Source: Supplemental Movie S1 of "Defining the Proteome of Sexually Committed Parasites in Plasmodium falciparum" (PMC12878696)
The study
The authors make fluorescent reporter lines of the human malaria parasite P. falciparum (strain NF54), grown in human red blood cells, to identify and sort parasites committed to forming sexual stages (gametocytes) and compare their proteins with those of non-committed parasites.

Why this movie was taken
It is part of the validation of a dual reporter line. Green is GFP-tagged AP2-G, a transcription factor and sexual commitment marker; red is mScarlet-tagged GEXP02, an early gametocyte marker. Grey is transmitted light. Sexual commitment was induced in minimal fatty acid medium, and imaging began when the culture held mainly late schizonts. Live cells were attached to a concanavalin-A-coated dish at 37 °C and imaged by confocal microscopy in a single plane. The paper describes a 12 h time course, but the frame timing is not clearly stated, and the printed clock reads 00:00:00 in both the first and last frames, so it may not be reliable. Scale bar 10 µm. The white arrowhead is not explained.

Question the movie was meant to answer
How do the green and red reporter signals in individual parasites behave over the course of imaging, and how do they relate to each other?

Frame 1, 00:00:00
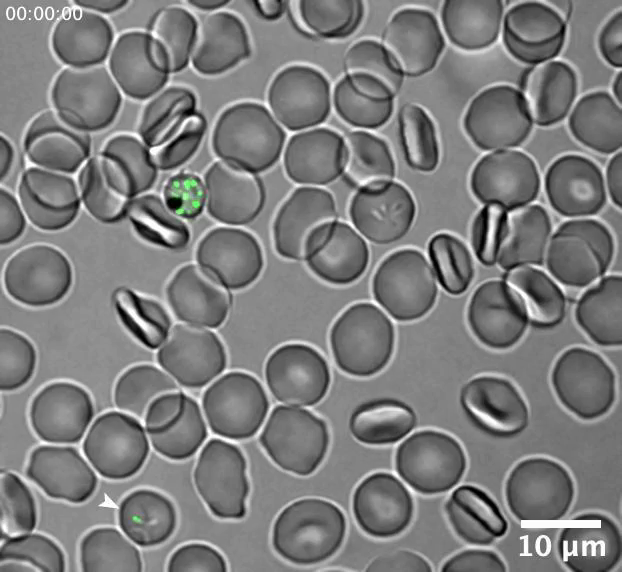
The system is *Plasmodium falciparum* at the switch between asexual growth and sexual development inside human red cells. A schizont divides its nucleus many times and packages the copies into merozoites, which burst out and each invade a new red cell. In a committed schizont, AP2-G is known to act in the nuclei to turn on gametocyte genes, and its merozoites typically become sexual rings. GEXP02, an early gametocyte protein exported into the host cell, should come on later, so the two reporters test whether individual parasites move from commitment into differentiation.

Most red cells here look uninfected. One holds a committed late schizont: AP2-G-GFP sits in many separate spots, as expected for the nuclei of forming merozoites, around a dark clump of hemozoin, the crystallised waste of digested haemoglobin. The compact, rounded infected cell fits a schizont near egress. The arrowheaded cell carries a single AP2-G-GFP spot beside a pale, irregular body, probably a young sexual ring with one nucleus that has already invaded. Another red cell contains pale, petal-like streaks without reporter signal, possibly an AP2-G-negative or out-of-plane parasite. No GEXP02-mScarlet is detectable, so the labelled parasites show commitment without visible gametocyte-marker expression yet.

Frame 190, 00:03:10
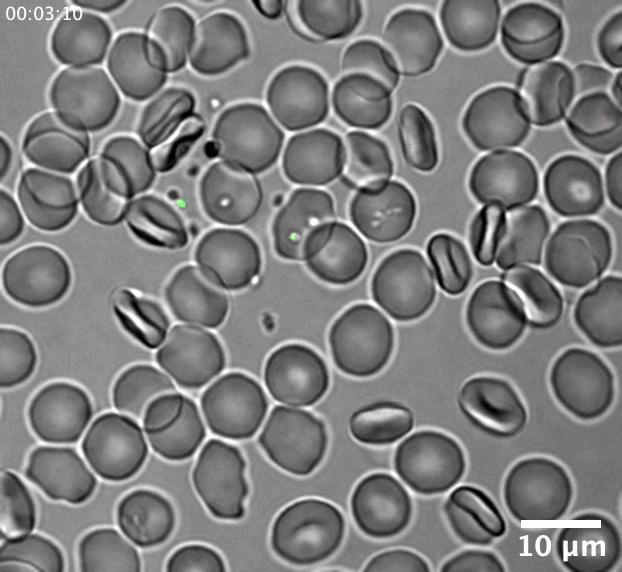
The committed schizont undergoes egress, releasing merozoites that carry AP2-G-GFP toward new host cells. It is still intact at 00:01:20 and has burst by 00:01:30, a release within one step. In other *P. falciparum* work, proteases break down the vacuole and red-cell membranes while the parasite's force helps throw merozoites outward. The hemozoin remains as a compact residual body against a neighbouring red cell.

The freed merozoites meet adjacent red cells, and an edge-on neighbour bends where they gather, probably from attachment. At 00:02:40 an AP2-G-GFP-positive merozoite overlies a more distant, flat-sided red cell, and one still lies over a different part of that cell at 00:03:10. Moving bodies like these are more likely on the surface than already inside. Other merozoites lack visible GFP, perhaps from focus. Most merozoites travel only a few micrometres per step, which would suit a clock that counts minutes and seconds.

The arrowheaded parasite's AP2-G spot vanishes, returns and vanishes again, suggesting movement through the plane rather than loss of protein. No clear GEXP02 appears, so AP2-G is inherited through egress before the gametocyte marker is detectable.

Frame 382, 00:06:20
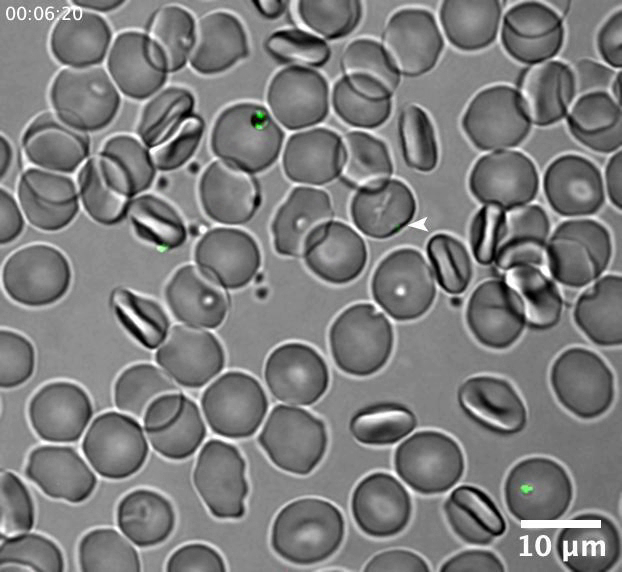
An AP2-G-positive merozoite now appears to settle on, and probably enter, the flat-sided red cell. Arrowheads follow it as it wanders over that cell; from 00:05:00 to 00:05:30 it stays within about 1 µm of one place, and at 00:05:40 the arrow marks a pale body about 1.5 µm away, without GFP, which then stays put. By 00:06:20 the cell's outline is turning scalloped, as red cells do within a minute of invasion [PMC4344246]. The GFP probably left the plane as the parasite sank in.

A second merozoite reaches the red cell with petal-like streaks, which has carried no GFP until now. It drifts in from the medium at 00:05:40, touches the rim, shows AP2-G at 00:06:00, and by 00:06:20 is a faint spot at the rim itself. The resident ring's streaks keep rearranging, apart from that spot.

Other AP2-G-positive bodies hold the margin of the edge-on cell from 00:03:40 and reach another distant cell by 00:05:10; the latter came in from outside and may only be attached. The parasite arrowheaded at the start shows AP2-G last clearly at 00:03:40, while its streaks remain.

The hemozoin body carries AP2-G spots, probably retained merozoites or nuclei. GEXP02-channel specks only flicker.

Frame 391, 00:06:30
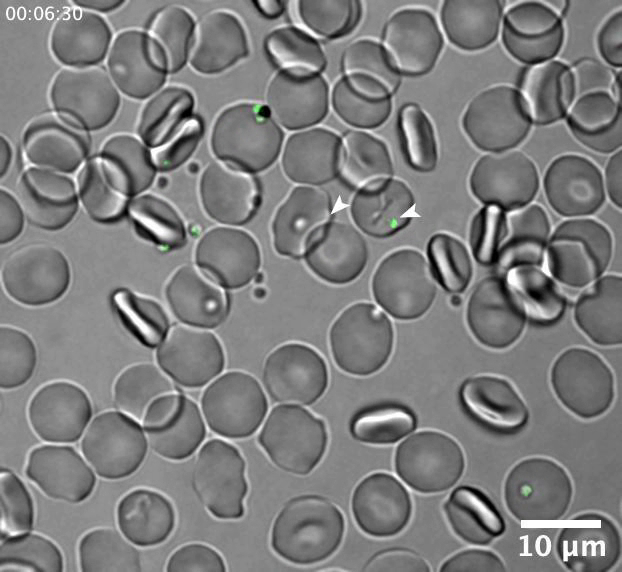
An AP2-G-positive merozoite has most simply just entered the red cell with pale streaks. It was outside the rim two steps earlier, at the rim one step earlier, and now lies about 1 µm inside and much brighter. Entry in *P. falciparum* takes roughly ten seconds [PMC4344246], which matches one step if the clock counts minutes and seconds, although a single plane cannot exclude a parasite lying on top of the cell. Because this cell already held a ring without visible AP2-G, the spot is probably a second, committed parasite, and it stays apart from the streaks.

A second arrowhead marks the margin of the flat-sided host cell, which has become angular around its pale, GFP-negative body. That shape change fits the echinocyte-like response to a recent invasion there.

On this clock egress was about five minutes ago, so both entries can come from the schizont that burst. A small body outside the red cells is now GFP-positive, probably a merozoite that has not invaded; it and a faint spot in an edge-on cell may have appeared through refocusing. The hemozoin body still carries AP2-G. No GEXP02 is detectable.

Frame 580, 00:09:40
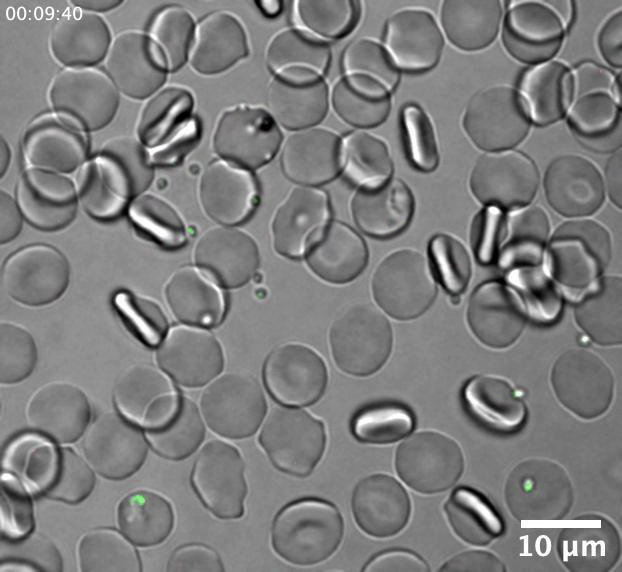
The newly infected cells respond while their parasites keep AP2-G in and out of view. The flat-sided host stays scalloped around its pale body throughout, as expected of post-invasion echinocytosis, which typically lasts 5–10 minutes [PMC4344246]. In the red cell with streaks, the entrant's AP2-G is bright until 00:07:20, then reappears at the same lower edge between 00:08:50 and 00:09:30. The streaks beside it take on a darker, spotted look from 00:07:40 and show no AP2-G of their own.

The parasite arrowheaded at the start, low in the field, regains AP2-G from about 00:07:20, loses it near 00:08:20, and turns bright at 00:09:40. Its nucleus has probably moved into the plane, though accumulation is possible.

A pale body drifts to another red cell's rim at 00:07:50, shows AP2-G and stays there. It could be a merozoite from the observed schizont still searching for a host; entry is not shown.

The hemozoin body loses its AP2-G by 00:09:10, through focus, bleaching or degradation. The red cell beneath bulges and then crenates from about 00:08:30, with additional pale bodies appearing on it, so failed merozoite entry is one possible cause. Specks in the mScarlet channel sit on the pigment itself and are not GEXP02 in a parasite.

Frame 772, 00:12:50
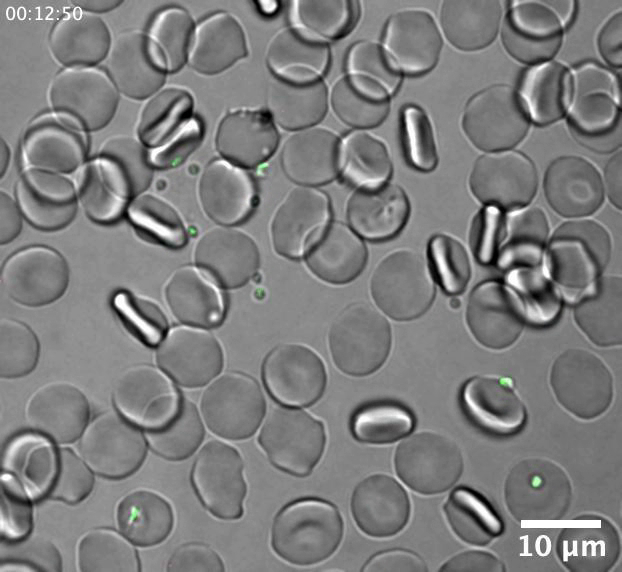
AP2-G now persists most convincingly in the parasite with pale streaks low in the field, still without sustained GEXP02. Its signal is present throughout this interval, about tenfold stronger at first than in the preceding minutes, and shifts inward as an irregular, elongated patch beside the streaks. Extracellular bodies also gain GFP early in the interval, so a better focal plane explains part of the rise. The patch looks broader than a compact ring nucleus, so AP2-G outside the nucleus, blur or a failing parasite remain possible.

The cell that a merozoite entered shows its rearranging streaks without AP2-G, so the entrant is probably out of plane while the resident ring is not visibly labelled. The flat-sided host is still scalloped, and its pale body fades from view by 00:12:00.

Contact alone does not show infection. An AP2-G-positive body drifts near the crowded cluster, and the body on another red cell's rim now shifts along it, suggesting loose attachment. At 00:12:40 a hollow, AP2-G-positive body lies free between red cells; the authors mark it "extracellular ring???". A merozoite that began ring-like shape change without a host would explain it, as would a damaged parasite. Stationary extracellular bodies keep weak, flickering GFP.

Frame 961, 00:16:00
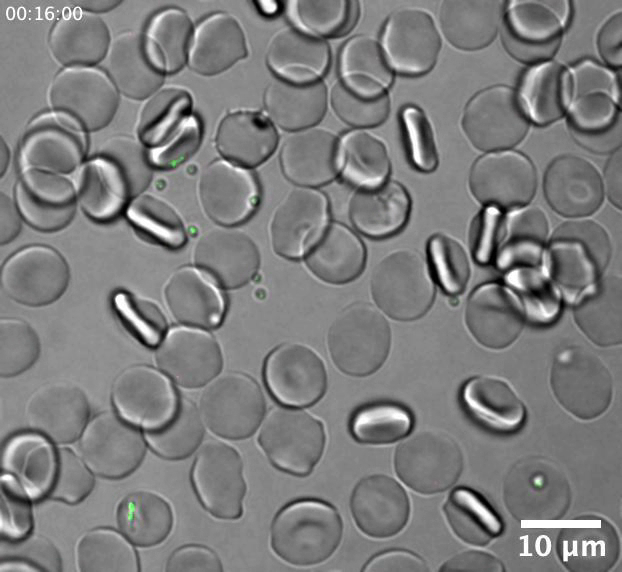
The flat-sided host cell recovers its smooth outline by about 00:14:00, having been scalloped since about 00:06:20. A response of some eight minutes on a minutes-and-seconds clock is what follows a successful invasion, and a faint ring-like feature now lies inside it. This recovery also argues that the movie covers minutes, not hours, even though the paper describes 12 h. The cell beside the hemozoin, by contrast, stays crenated.

The parasite with pale streaks low in the field stays AP2-G-positive, its signal drawn into an elongated band that still doesn't look like one compact ring nucleus. In the red cell that was entered, AP2-G returns faintly at the lower edge at 00:15:20–00:15:30, close to where the merozoite went in. No sustained GEXP02 follows, and on this clock none would be expected in newly entered parasites.

At 00:13:50 several extracellular bodies gain GFP together while the spot on the red cell near the scale bar nearly loses it, leaving a pale body. Such opposite, simultaneous changes indicate a focal shift rather than AP2-G synthesis or loss. The loosely attached body lifts off its red cell's rim, returns over that cell and then disappears, so it is wandering rather than invading.

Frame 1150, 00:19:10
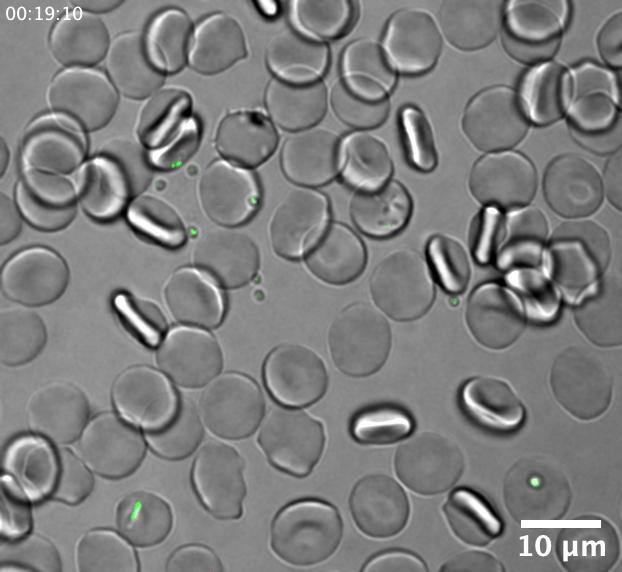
The committed parasites keep AP2-G without sustained GEXP02, so this interval still shows persistence of the commitment marker rather than detectable gametocyte differentiation. In the parasite low in the field, AP2-G stays present throughout. Its band shortens around 00:16:40 and lengthens again into a slanted bar by 00:19:10, probably as the parasite reshapes or turns inside its host cell.

The doubly occupied red cell shows AP2-G at 00:16:20–00:16:40 and again, faintly, at 00:19:10, both times near the edge where the merozoite entered. Recurrence there fits the committed newcomer moving through the plane, rather than the older ring switching on AP2-G.

The red cell near the scale bar loses its AP2-G spot at 00:17:00, as extracellular bodies brighten, and regains it by 00:19:10 as they dim, again fitting focal shifts. That body has neither deformed the cell nor changed into a ring, so it is probably still attached to the surface. Another pale body, stationary over a neighbouring red cell since early in the movie, slides to that cell's edge at 00:16:50 and comes free by 00:17:10. The AP2-G-positive body drifting in the medium at 00:17:30 is probably the same merozoite, so it never entered.

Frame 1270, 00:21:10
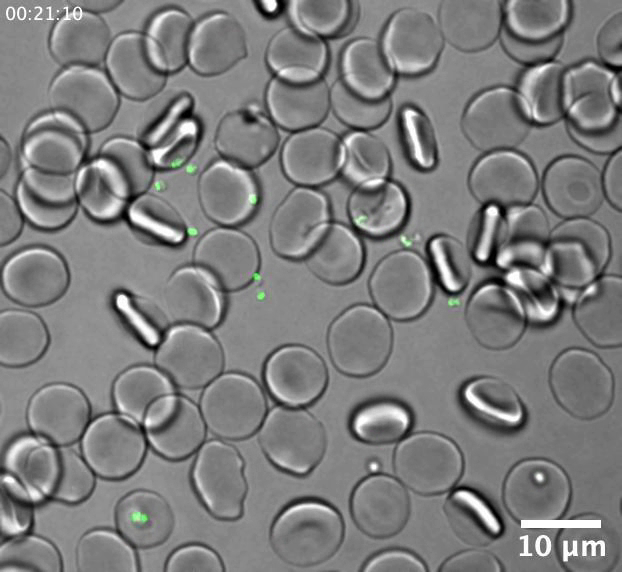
The merozoites that entered now look like young rings. In the doubly occupied red cell, a sustained AP2-G patch appears at the lower edge from 00:20:00, is arrowheaded at 00:20:40, and by 00:20:50–00:21:00 has a curved, hollow outline, separate from the unlabelled streaks of the older ring. In the flat-sided host, an arrowhead at 00:20:20 marks a small pale ring without GFP at this level. On a minutes-and-seconds clock both are about 15 minutes after entry. The labelled patch appears before the extracellular bodies brighten together at 00:21:10, so a field-wide focal shift cannot explain its onset; the parasite turning into the plane is the likeliest reason.

A C-shaped AP2-G-positive body is arrowheaded beside an edge-on red cell at 00:19:50, then drifts to the doubly occupied cell and lodges against its outer edge without entering. Its hollow form resembles the earlier free body the authors queried as an extracellular ring; clumped merozoites or a remnant remain possible. A small pale body likewise slides off a red cell lower in the field, showing GFP only at 00:20:50.

The parasite low in the field contracts its AP2-G bar into a lobed patch. No sustained GEXP02 appears in any AP2-G-positive parasite.

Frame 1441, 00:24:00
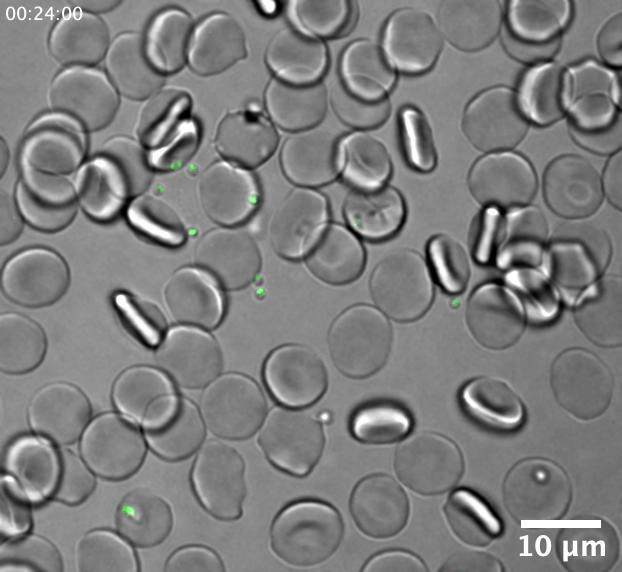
One red cell now clearly holds two different parasites. At 00:22:40 the authors' two arrowheads mark a small, hollow AP2-G-positive ring on one side and the older ring's unlabelled, cross-shaped streaks on the other. The committed newcomer and a resident with no visible AP2-G therefore share a host, although a nucleus outside the plane could hide weak signal in the resident. The newcomer's patch shifts inward by 00:23:00, condenses, then fades by 00:24:00 as the streaks keep reshaping. The small pale ring in the flat-sided host is visible again by the end.

The parasite low in the field fades to a faint spot by 00:22:20 and shows no GFP at 00:23:30, when its granular body is still visible, then displays a bright patch near the host rim at 00:24:00. So quick a return probably means its nucleus moved or the parasite turned, rather than that AP2-G was destroyed and remade. Opposite timing in the two cells argues against a field-wide focus change as the sole cause.

The C-shaped body has left by 00:21:40. Another AP2-G-positive body touches an edge-on red cell at 00:23:30 but lies outside the cells at 00:24:00, without invading. No sustained GEXP02 appears.

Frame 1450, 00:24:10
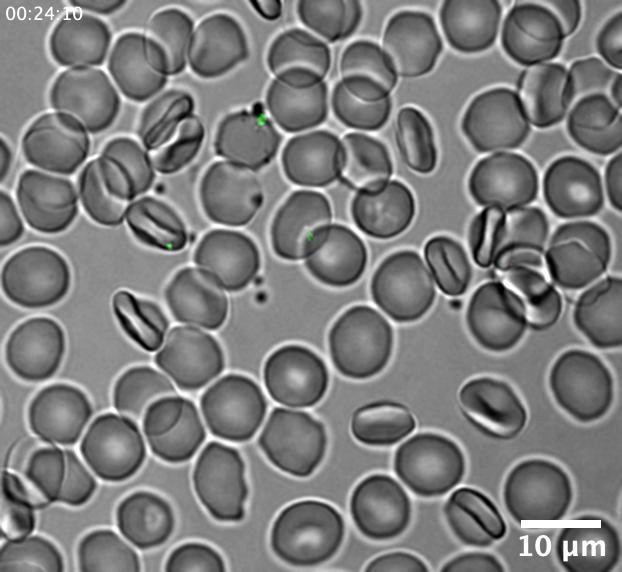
The reporters give no sign that the parasites changed state in this one step. The whole field refocuses at once: every red cell's outline and the extracellular bodies change contrast together, and those bodies lose their GFP. The low parasite and the committed newcomer in the doubly occupied cell also go GFP-negative while pale parasite bodies remain visible in both hosts, so their AP2-G has most likely left the imaged slice rather than been degraded.

The new plane reveals AP2-G elsewhere. In the flat-sided host, a spot appears where it overlaps its neighbour, within about 1 µm of the small ring seen one step earlier. This suggests that the young ring does carry AP2-G, at a level the previous plane missed, although the overlapping neighbour cannot be excluded as its host. A bright patch beside the hemozoin on the crenated red cell shows that some labelled merozoite or nuclear material persisted out of focus, so its earlier loss was not mainly degradation or bleaching. A spot at the rim of an edge-on red cell is where one had settled early in the movie. None of these sudden appearances shows new AP2-G synthesis. No GEXP02 is detectable at this level either.

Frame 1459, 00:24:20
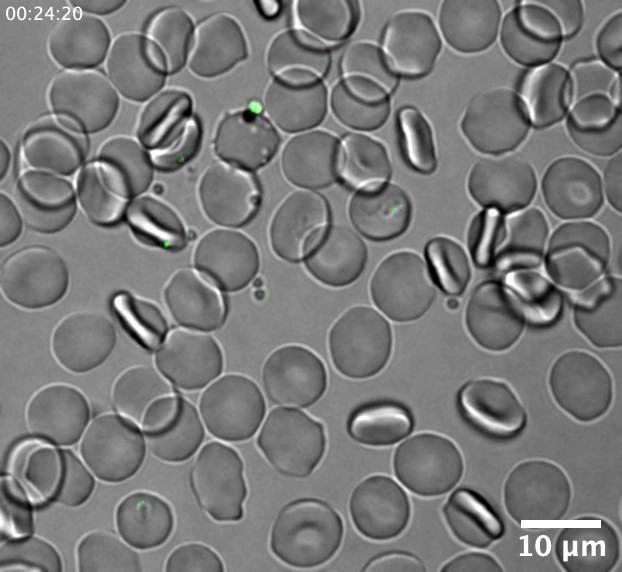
The low parasite and the doubly occupied cell both show AP2-G again one step after going dark. This supports the view that the protein had left the imaged slice rather than been degraded. The whole field refocuses again, so the return need not be new synthesis. In the doubly occupied cell, AP2-G is now a thin, broken band on the opposite side from its last position, so the newcomer has probably moved, or a different part of the pair is in plane; which parasite carries it cannot be told here. In the parasite low in the field it is a small hooked patch near the rim. Neither looks like a compact round nucleus, so whether the signal is strictly nuclear remains open. The mScarlet channel shows nothing convincing as GEXP02.

AP2-G beside the hemozoin is now a bright, rounded body on the side away from the crenated red cell, probably a retained merozoite or remnant that has turned with the pigment. The spot on the edge-on cell's rim persists through the refocus. The spot in the flat-sided host disappears while small dark marks remain inside that cell, so its ring has probably gone out of plane.

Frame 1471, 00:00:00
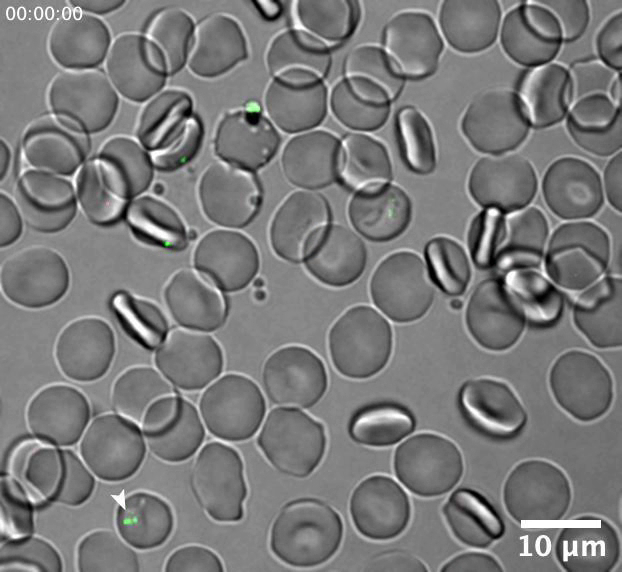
The AP2-G-positive parasites finish the movie with their commitment marker intact and no convincing GEXP02. The red cells are almost exactly where they were, so this is the next time point and the reset clock is an error.

In the arrowheaded parasite low in the field, the hooked AP2-G patch is now two bright adjoining spots, about 2 µm away and nearer the host rim. The parasite probably turned or reshaped through the slice. Two spots could be one folded nucleus, two parasites in one cell, or AP2-G outside the nucleus; they don't show division. The parasite has neither visibly enlarged nor formed dark pigment since the start, as a ring would over many hours, which again favours a movie of minutes.

The doubly occupied cell keeps its broken AP2-G band, and the hemozoin-associated body and the spots on edge-on cells also persist. Faint mScarlet-channel traces lie near the arrowheaded parasite, but similar specks occur in cells without AP2-G, so they may be noise. The movie thus shows AP2-G carried through egress into new host cells, not a demonstrated handover to GEXP02.

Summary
Sexual commitment is known to begin when AP2-G switches on gametocyte genes in a schizont, whose merozoites carry that program into new red cells; GEXP02 should follow as they differentiate. Here one schizont carries AP2-G in many nucleus-like spots. It is intact at 01:20 and ruptured by 01:30, scattering AP2-G-positive merozoites and leaving hemozoin.

Two merozoites then appear to invade. One wanders over a flat-sided red cell and settles by about 05:40; that cell is scalloped from about 06:20, smooth again by about 14:00, and holds a small ring at 20:20. Another reaches the red cell with petal-like streaks at 05:50–06:20, lies inside its rim at 06:30, and is a hollow AP2-G-positive ring by 21:00, beside an older ring without visible AP2-G. Several other merozoites attach, wander or detach without entering. A resident ring low in the field, arrowheaded in the first and last frames, carries AP2-G from the start, flickering in and out of view.

In other work *P. falciparum* enters in about ten seconds and echinocytosis begins within a minute and lasts 5–10 minutes [PMC4344246]. The clock therefore probably counts minutes and seconds, giving about 24 minutes, although the paper describes 12 h.

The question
The movie answers the question partly. AP2-G is clear before egress (first frame), in released merozoites (01:30 onward), in a parasite tracked into a new host (06:30, then 20:00–24:00), and in the low resident ring through the last frame. Its flickering mostly reflects parasites or the focal plane moving, so it does not measure protein turnover. GEXP02 never gives a sustained signal; mScarlet-channel traces beside AP2-G are no stronger, relative to AP2-G, than those beside a merozoite that did not visibly invade. A *gexp02*-promoter reporter was first detected 10–15 h after invasion [PMC6787211], so the new rings would be too young if the movie lasts minutes. The movie supports AP2-G inheritance through egress and apparent invasion, but shows no AP2-G-to-GEXP02 transition or correlation.

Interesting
1. An AP2-G-positive merozoite enters a cell that already holds an unlabelled ring, and the two stay distinct (two arrowheads at 22:40). I am fairly sure of two parasites, less sure that the older one is uncommitted. Z-stacks with a DNA dye, followed until GEXP02 should appear, would show whether they take different fates. Such cells would also be sorted as AP2-G-positive, mixing proteomes.

2. The flat-sided cell regains its shape, but the red cell beside the hemozoin crenates from about 08:30 and stays so to the end. In other work, echinocytes whose invasion was blocked after rhoptry release often failed to recover within 30 minutes [PMC4344246]. A failed entry is therefore plausible here, with membrane damage from the attached remnant as the alternative. There is only one such cell. Calcium and membrane-integrity dyes, with invasion-blocked merozoites as a control, would test it.

3. Hollow AP2-G-positive bodies lie free at 12:40, where the authors print "extracellular ring???", and at 19:50. They may be merozoites that changed shape without a host, or dying parasites; I have low confidence in either. A parasite-membrane marker and a viability dye would separate them, and an untagged parent line would exclude autofluorescence.

